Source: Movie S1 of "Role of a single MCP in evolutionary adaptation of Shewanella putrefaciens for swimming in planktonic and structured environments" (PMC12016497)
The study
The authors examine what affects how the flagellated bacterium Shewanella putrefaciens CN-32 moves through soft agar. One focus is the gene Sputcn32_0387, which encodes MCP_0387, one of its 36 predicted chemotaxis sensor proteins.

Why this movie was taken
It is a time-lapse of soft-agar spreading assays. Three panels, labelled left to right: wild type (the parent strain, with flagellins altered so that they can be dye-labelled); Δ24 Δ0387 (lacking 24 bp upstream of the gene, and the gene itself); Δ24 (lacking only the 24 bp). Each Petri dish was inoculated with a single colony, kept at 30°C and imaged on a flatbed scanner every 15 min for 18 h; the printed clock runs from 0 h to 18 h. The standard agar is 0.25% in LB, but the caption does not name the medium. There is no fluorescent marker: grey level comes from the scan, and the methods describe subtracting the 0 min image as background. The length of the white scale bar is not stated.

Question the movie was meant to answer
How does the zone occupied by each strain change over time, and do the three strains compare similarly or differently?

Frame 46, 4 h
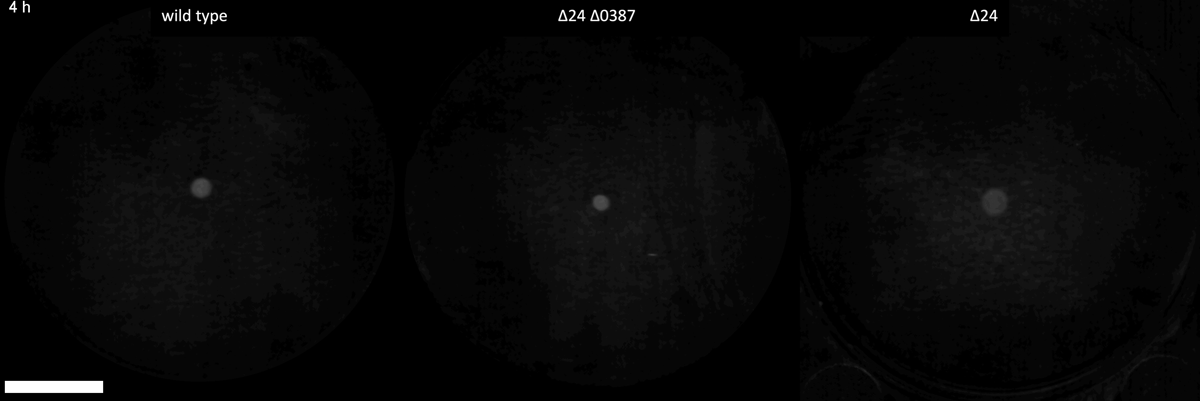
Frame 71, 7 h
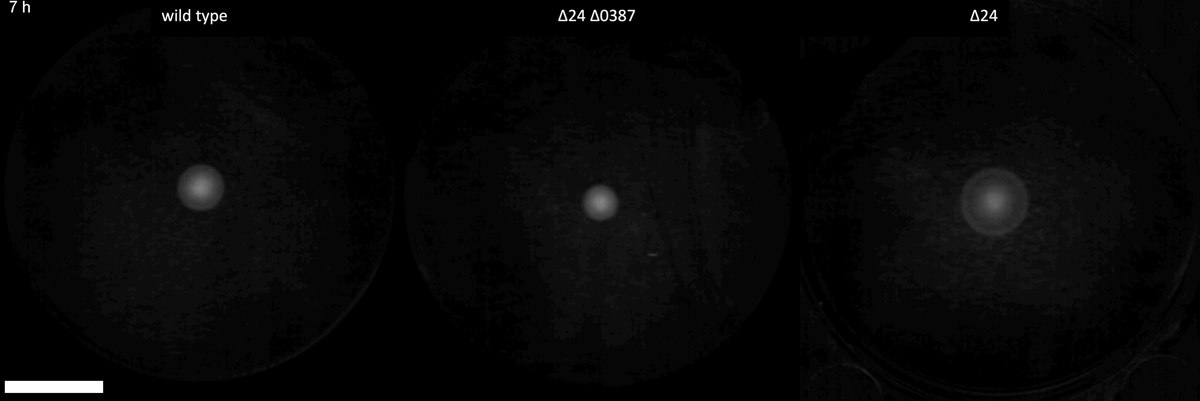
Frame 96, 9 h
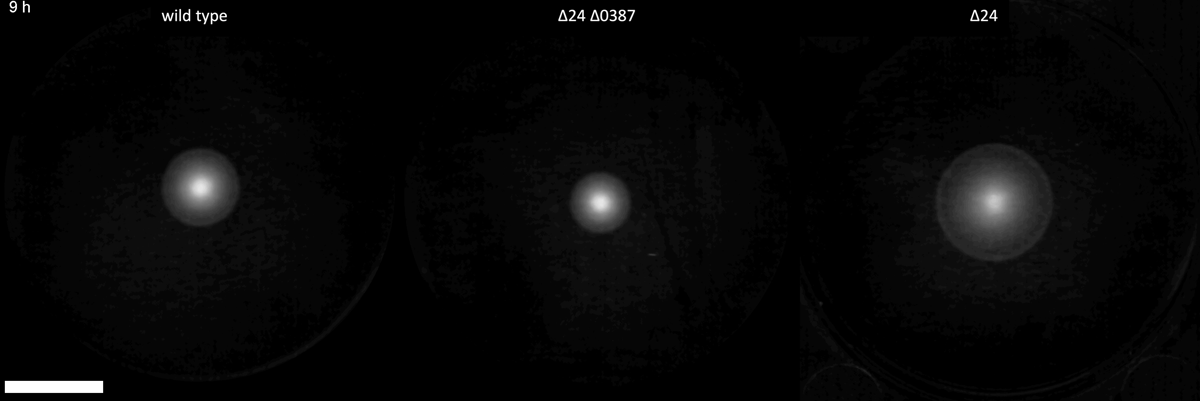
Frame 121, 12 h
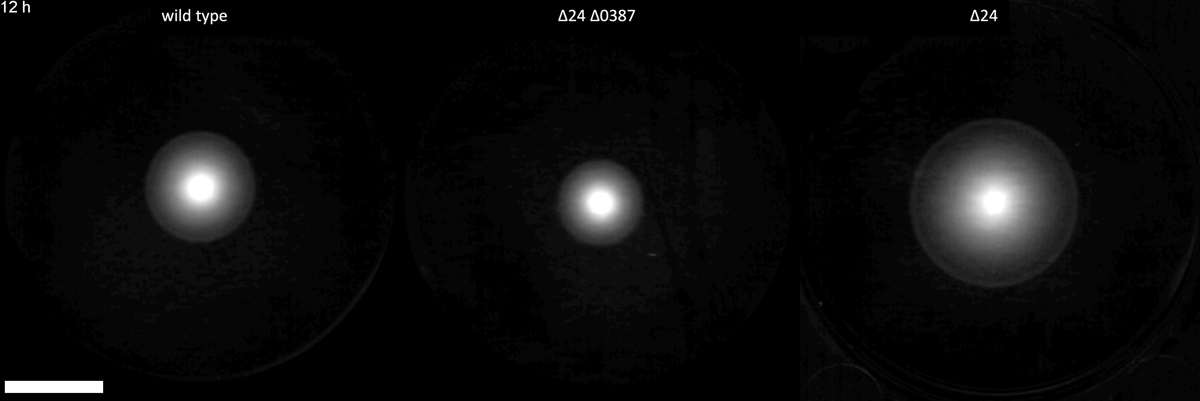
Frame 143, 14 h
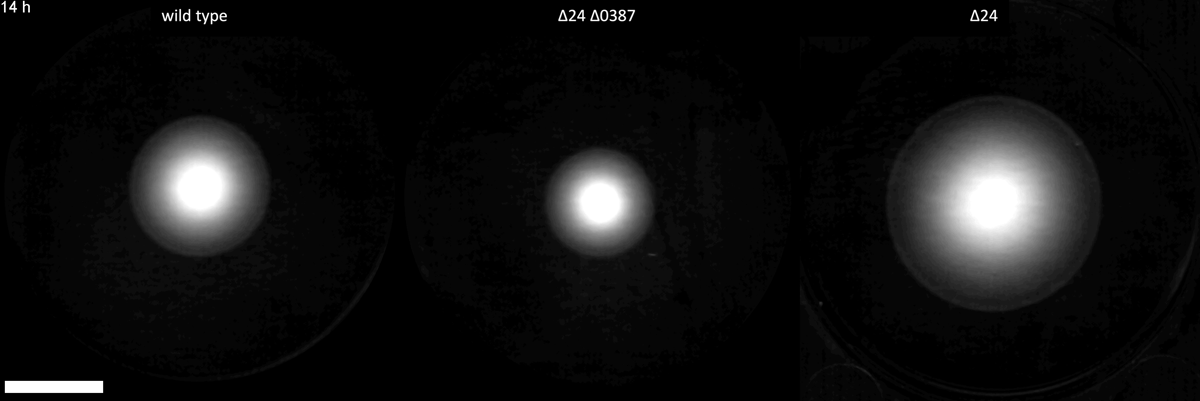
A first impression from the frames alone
Δ24's leading rim appears, then fades, while its front keeps the same speed. The frames show a thin ridge, denser than the zone just behind it, leading Δ24 from about 6 h. It is clearest around 7.5 to 10 h and barely detectable by 18 h. Over 9 to 18 h the edge still advances at a nearly constant pace, so ridge contrast and front speed appear uncoupled. As known from other bacteria, a steady chemotactic band fed by growth should keep a roughly constant profile. Possible explanations, all inference: an early band that follows an attractant which runs low while a second attractant keeps driving the front; a band that leaks cells; or a constant rim hidden as glow and growth brighten the zone behind it.

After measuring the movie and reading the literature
Mutant's leading rim weakens but does not vanish
On the one plate filmed, the thin dense rim at the edge of the fast-spreading Shewanella mutant gets lower over nine hours but never disappears, while the edge advances at a nearly constant speed and the rest of the edge profile hardly changes, much as expected of an ordinary, nearly steady travelling front.

First, what cannot be tested: there is one plate per strain, no raw scan, no cell count and no defined attractant. Nothing here can identify a mechanism.

The question was whether the thin dense rim leading the Δ24 colony fades away while the front keeps its speed.

The rim is seen in 1 of 3 strains. It stands about 4 grey levels above the dip behind it at 7.5-9 h; the same measure finds none in the other two strains at 5 of 5 times each. It then weakens to 2.00±0.23 at 18 h, in 6 of 6 sectors. So the reader was right that it weakens, but it remains measurable, and visible when stretched. Mean front speed stays at 10.2-10.4 px/h from 9 to 18 h, though by sector two of six slow by about 4% and three speed up.

The rest of the edge barely changes. Between 9-10 h and 17-18 h the level goes from 22.7 to 21.7 at 10 px inside, 38.3 to 38.9 at 20 px and 60.6 to 62.6 at 30 px, and edge width is constant. The zone behind does not drown the rim. Rim height above a dip is a small difference between larger terms, so a modest change looks large: a simulated band 9% smaller reproduces the late rim, though this check shares its inputs with the fit. Measured over the slope of the trailing zone, the excess falls 12%; 17 of 21 fixed-band fits fall by 7-16%, 4 rise, and a free fit falls 26%. The same outer step falls 8% and 10% in the two rimless strains against 14% in Δ24. Part of the loss may be a drift shared by the plates, but this is not shown. For the eye, a falling background and a clipped centre add to the effect.

The best account is an ordinary, nearly steady travelling front (about 65%). Real slow thinning at constant speed comes next (about 25%). The two-attractant idea has no support here (about 5%). The contrast the reader drew, between a steady band and this one, is much weaker than it looked.

The paper states the constant lead, and Fig 1B shows a rim in the evolved strain without comment; no opened figure or supplement measures it. In E. coli, near-constant speed with stable profiles and slow loss is already published, as is growth compensating leakage. What is left is a description of one plate. Raw scans of replicate plates would decide whether the 10-25% is cells or optics.

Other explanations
1. Real slow thinning of the band (net leakage or poorer feeding) at constant speed (about 25%). For: 6 of 6 sectors fall; 18 of 22 band fits fall, counting the free fit; slow decay is known in E. coli bands without growth. Against: rimless strains lose a similar number of grey levels at the same offset. 
2. Early band following an attractant that runs low while a second one drives the front (about 5%). Nothing in the movie separates attractants; fresh agar ahead of a front at constant speed should not be depleted. Untested.
3. Constant rim hidden because the zone behind brightens (first reader's third option). Literally wrong: 7.5-10 px behind, the subtracted level falls slightly. For the eye, clipping matters: 19 clipped pixels at 9 h, 10,248 at 18 h; the rim, at about 20-40 of 255, is never clipped.
4. Averaging over a non-round edge: rejected, at most about 1 px out of round and constant edge width.
5. Lower gain where the background is lower (13.1 at 9 h, 2.7 at 18 h): not supported within one time point (background 8.0, rim 3.8; background 15.4, rim 3.3), but clipped background subtraction cannot be excluded without raw scans.
6. Local rim loss slows the front: undecided. Six sectors only; the two that slowed had late rims of 2.9 and 1.3.

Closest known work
Nearest: PMC5988668 (opened), E. coli bands in a channel: 'Band speed, number of cells in the band, and density profiles were stable over time with a slow decay due to cells falling off at the back of the band'. Same: near-constant speed, stable profile, slow loss. Differs: species, defined attractant, channel, no growth focus, minutes not hours. What is left as new: only a description of a rim's time course in Shewanella soft agar, on one plate.
PMC13674483 (opened): E. coli in granular hydrogel; constant speed, growth compensates leakage. Differs: intensity of the front rises there.
PMC8563000 (opened): E. coli group with constant speed and stable moving profile; expansion speed rises with Tar level. Differs: species, receptor, set-up.
Two other papers, tried by remembered number, were not in the open collection; the search cannot exclude closer ones.

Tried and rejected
Rim fading to nothing: rejected, 2.00±0.23 at 18 h. Out-of-round smearing and rim saturation: rejected. 
Results that went against my reading: rim falls in 6 of 6 sectors; free fit falls 26%; the first fit gave a LOWER band at 8-9 h (8.09) than at 9-10 h (9.39), so it does not reproduce the early maximum of rim height. My first draft called the band 'flat from 9 to 16 h, 10% down at the end'; model choice does not allow that precision. 
Fit as detector: unreliable outside Δ24. In Δ24Δ0387 it is negative in 9 of 10 windows and spuriously +9.4 in one badly fitted window (rms 3.0); in wild type it gives 3.6-6.7 for a shoulder. The line-extrapolation measure gives positive values in all three strains, so it can follow Δ24's rim but cannot detect one; in Δ24Δ0387 it falls strongly, from 13.9 to 2.5. Early negative 'rim' values in rimless strains came from window limits.

